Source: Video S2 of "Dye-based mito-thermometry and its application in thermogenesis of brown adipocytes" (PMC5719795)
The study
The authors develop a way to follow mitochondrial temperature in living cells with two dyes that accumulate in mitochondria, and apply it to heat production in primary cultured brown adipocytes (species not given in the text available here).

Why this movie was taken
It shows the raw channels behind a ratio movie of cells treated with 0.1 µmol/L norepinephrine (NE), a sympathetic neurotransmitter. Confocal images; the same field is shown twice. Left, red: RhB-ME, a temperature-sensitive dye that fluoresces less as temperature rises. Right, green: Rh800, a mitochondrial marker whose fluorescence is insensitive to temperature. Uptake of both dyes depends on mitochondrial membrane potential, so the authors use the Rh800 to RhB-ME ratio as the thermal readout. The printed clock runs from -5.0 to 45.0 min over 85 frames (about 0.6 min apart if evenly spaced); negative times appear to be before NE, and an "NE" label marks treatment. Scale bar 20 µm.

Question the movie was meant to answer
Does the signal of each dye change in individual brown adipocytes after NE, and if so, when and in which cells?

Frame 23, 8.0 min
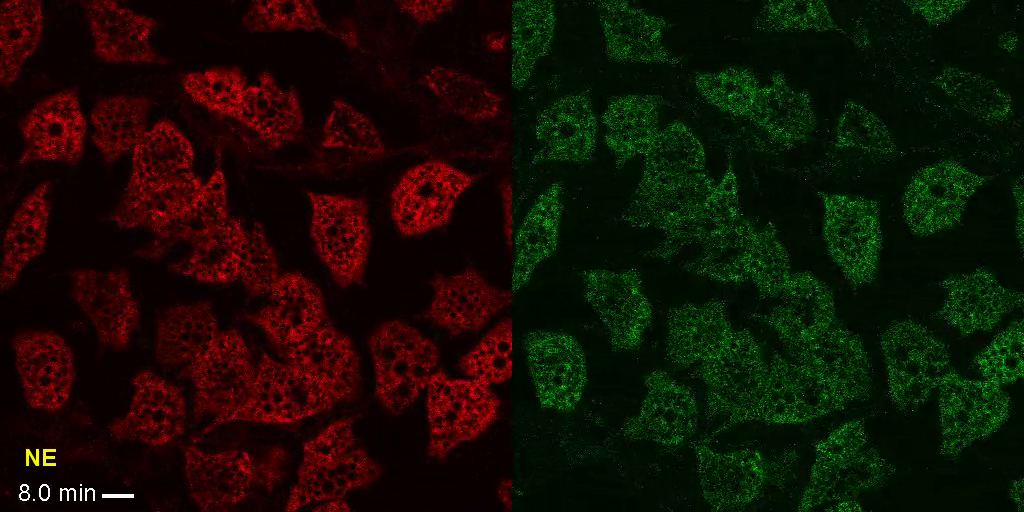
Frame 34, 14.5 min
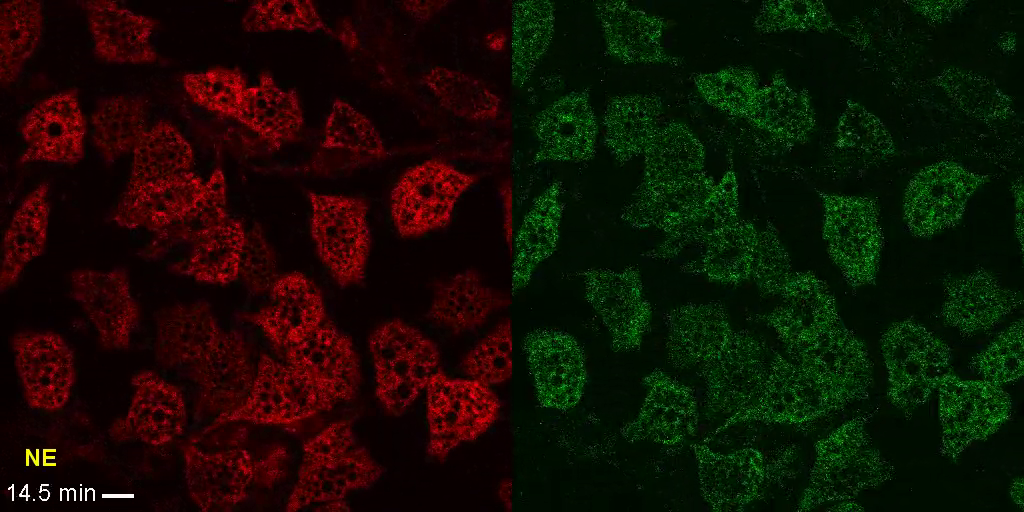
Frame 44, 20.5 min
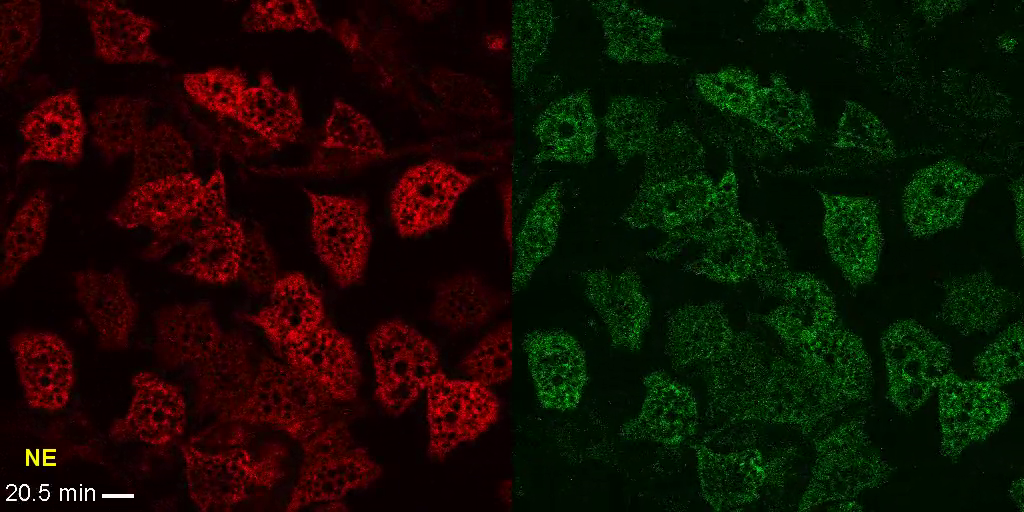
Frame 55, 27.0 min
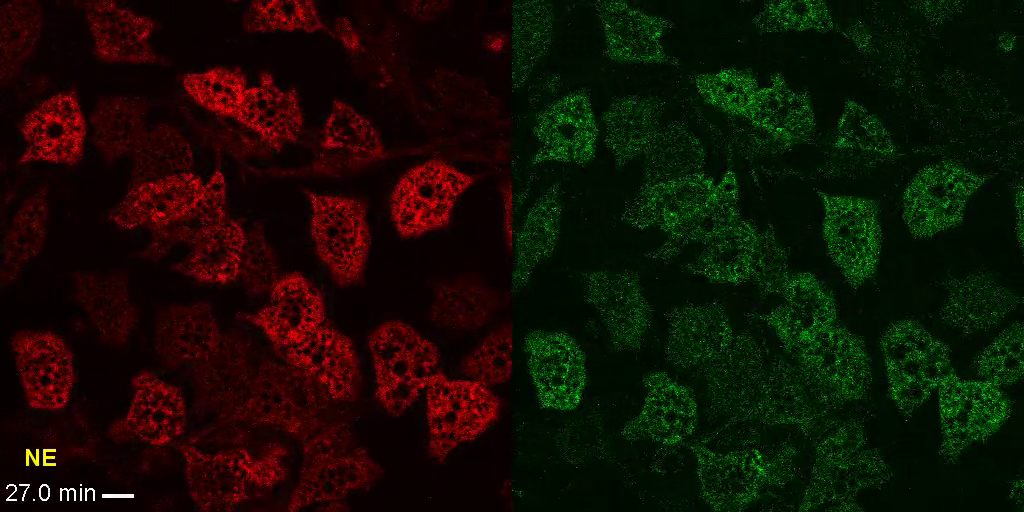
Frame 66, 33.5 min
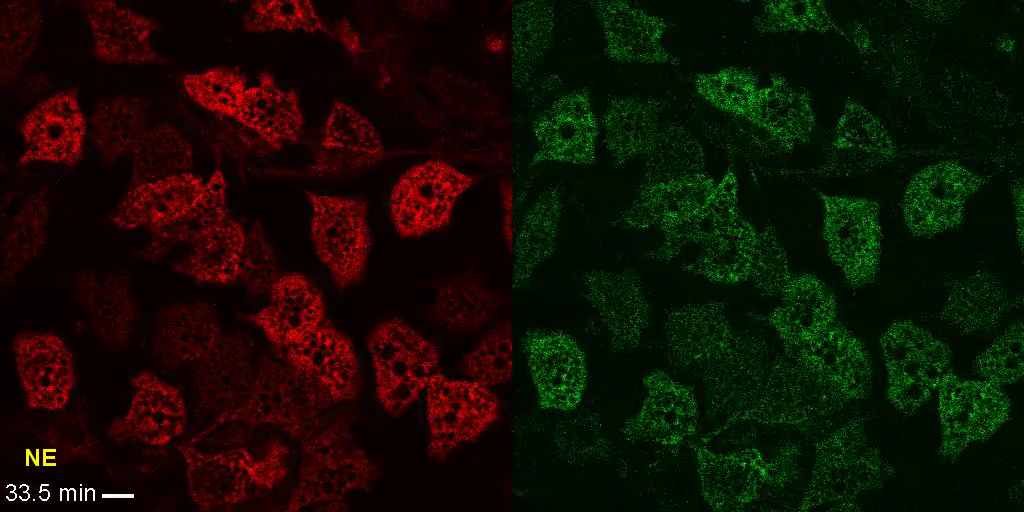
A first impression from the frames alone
Touching adipocytes hold opposite mitochondrial states across a sharp border for tens of minutes. Seen: the top chain cell and the cell below it have similar RhB-ME until about frame 32. The top cell fades by about frames 37-41 and a crisp border then persists, with the lower neighbour bright to the end. The lower cluster shows the same kind of split. Established: heat crosses a cell width in well under a second, so a lasting temperature step this sharp is hard to sustain. Inference: each cell probably makes its own switch in membrane potential and dye content, so the raw RhB-ME contrast cannot be read simply as a temperature map. A threshold in lipolysis or UCP1 activation could produce two states under one dose.

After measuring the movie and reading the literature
Touching brown fat cells respond separately to norepinephrine
In one film, 4 of 11 pairs of apparently touching brown fat cells went opposite ways after norepinephrine, one losing and the other gaining both mitochondrial dyes, which fits each cell changing its own mitochondrial voltage; the same laboratory later reported these two groups of cells.

What is missing comes first. This is one field with no second norepinephrine (NE) movie, no vehicle film, no independent potential probe and no heat probe free of potential. The pattern can be checked; its cause cannot.

The pattern is there. In 4 of 11 pairs of apparently touching cells, one cell lost and the other gained both dyes; in 7 of 11 both went the same way. That is no more than chance would give with 11 of 25 cells fading, so contact does not create the contrast; it only makes it visible. In the central chain the top cell rises with its neighbour, half-falls at 16.4 min and stays dim, and the contrast lasts from frame 37 to the end. The change steps at the border within about 4 um, and shifting the regions does not remove the split. The lower cluster shows several latencies, but its middle cell recovers, so that split is not fixed.

The telling measurement is Rh800. It is insensitive to temperature, yet it follows RhB-ME in 24 of 25 cells (r = 0.97). Raw RhB-ME contrast therefore mainly reports dye content. Established physics also forbids holding heat behind a cell border for half an hour at ordinary conductivity. Membrane potential is the likely cause, by inference. The authors use the ratio rather than raw red, so this does not overturn their readout. Indeed RhB-ME falls earlier in 10 of 11 fading cells and the ratio ends higher in them (p = 0.011); heat or unequal dye exit could do that.

Other results complicate the picture. RhB-ME was already rising before NE, so gains are not proof of hyperpolarisation. Fading cells started dimmer, with a higher ratio, which hints at prior differences between cells rather than only a switch (exploratory). Latencies of neighbours showed no detectable coupling, with low power.

CCCP raised the ratio in 38 of 38 sampled tiles, so the two-way split is not inherent to staining.

Little is new. The source paper reports 69 of 118 responders and shows this mosaic as ratio maps. The same laboratory then published depolarised and hyperpolarised groups from 150 single cells with the same dyes, and found that lipolysis signalling does not explain them and UCP1 only partly. What remains is one cell of 11 that recovers without washout being shown. That is a lead for a repeat, not a finding.

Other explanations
(1) Temperature alone. Against: Rh800 falls to a mean of 0.76x in the 11 fallers; heat diffuses across 20 um in about 3 ms, and at 1 nW per cell (quoted) a steady rise is of order 1e-5 K (my estimate). Caveat: a paper on slow non-diffusive heat dissipation (PMC13219429) surfaced in a check and was not opened. About 2% as main cause. (2) Real residual heat in the ratio, as the authors hold. For: RhB-ME falls earlier and further than Rh800 (10 of 11 cells), ratio higher in fallers (p = 0.011). Against: the ratio peaks near the dye loss and then declines in N, Y and S, compatible with faster RhB-ME exit. Cannot be decided. (3) Bleaching, focus or display: opposite changes in touching cells in the same frames; about 3%. (4) Plasma-membrane depolarisation releasing both dyes: about 10% as a main contributor; not testable. (5) Continued dye loading explaining the gains: partly likely, given the pre-NE rise; it cannot explain the falls. (6) Pre-existing cell differences: fallers started dimmer with a higher ratio (exploratory), so the two groups may differ before NE, not only in a switch. (7) Cell damage: unlikely in D, which recovers; not excluded in others. (8) Coupling between neighbours: latency difference 5.8 v 6.4 min expected, p = 0.33, n = 10; not detected, low power.

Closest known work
Nearest: PMC5680398 (opened, passages and figure legends). Same laboratory, dyes, NE dose and cell type; Fig. 1d-f gives single-cell Rh800 traces in depolarised and hyperpolarised groups (n = 150) and thermal response against potential, r = -0.73. The groups persist at 10 uM NE; HSL phosphorylation does not explain them and UCP1 level only partly; complex V is proposed. Same: the biological core, with far more cells. Left over here: the side-by-side contact view and one recovering cell. PMC9449420 (opened, passages): same two groups under CL316,243. PMC3983686 (opened, passages): some cells do not depolarise with NE; a wave crosses the cell (NE plus palmitate); repolarisation followed NE washout. PMC5518710 (opened, passages): TMRM rises moderately, then falls, after isoproterenol. PMC5635136, PMC5937889, PMC7242542, PMC5784886 and PMC13219429 were seen only in search results.

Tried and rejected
Pixel-wise dye correlation (0.25), replaced by per-cell values. Sigmoid fits to raw edges: unstable because lipid droplets break the profile, and some lines were misplaced; only fold-change profiles are relied on. Neighbour coupling of latencies: p = 0.33. Enrichment of opposite pairs at contacts: 4 of 11, no more than chance. Within-cell wave: planar fits mostly R2 below 0.35 (E 0.50, its two dyes disagreeing), so none claimed; 0.6 min sampling could miss a fast one. Colour-bar decoding of S1 and S3 is approximate and used only for direction. Micrometres assume 20 um is about 31 pixels, read by eye after an automatic bar measurement failed. Half-fall times assume evenly spaced frames. X_br covers a cell with uneven timing, so its latency is unreliable.

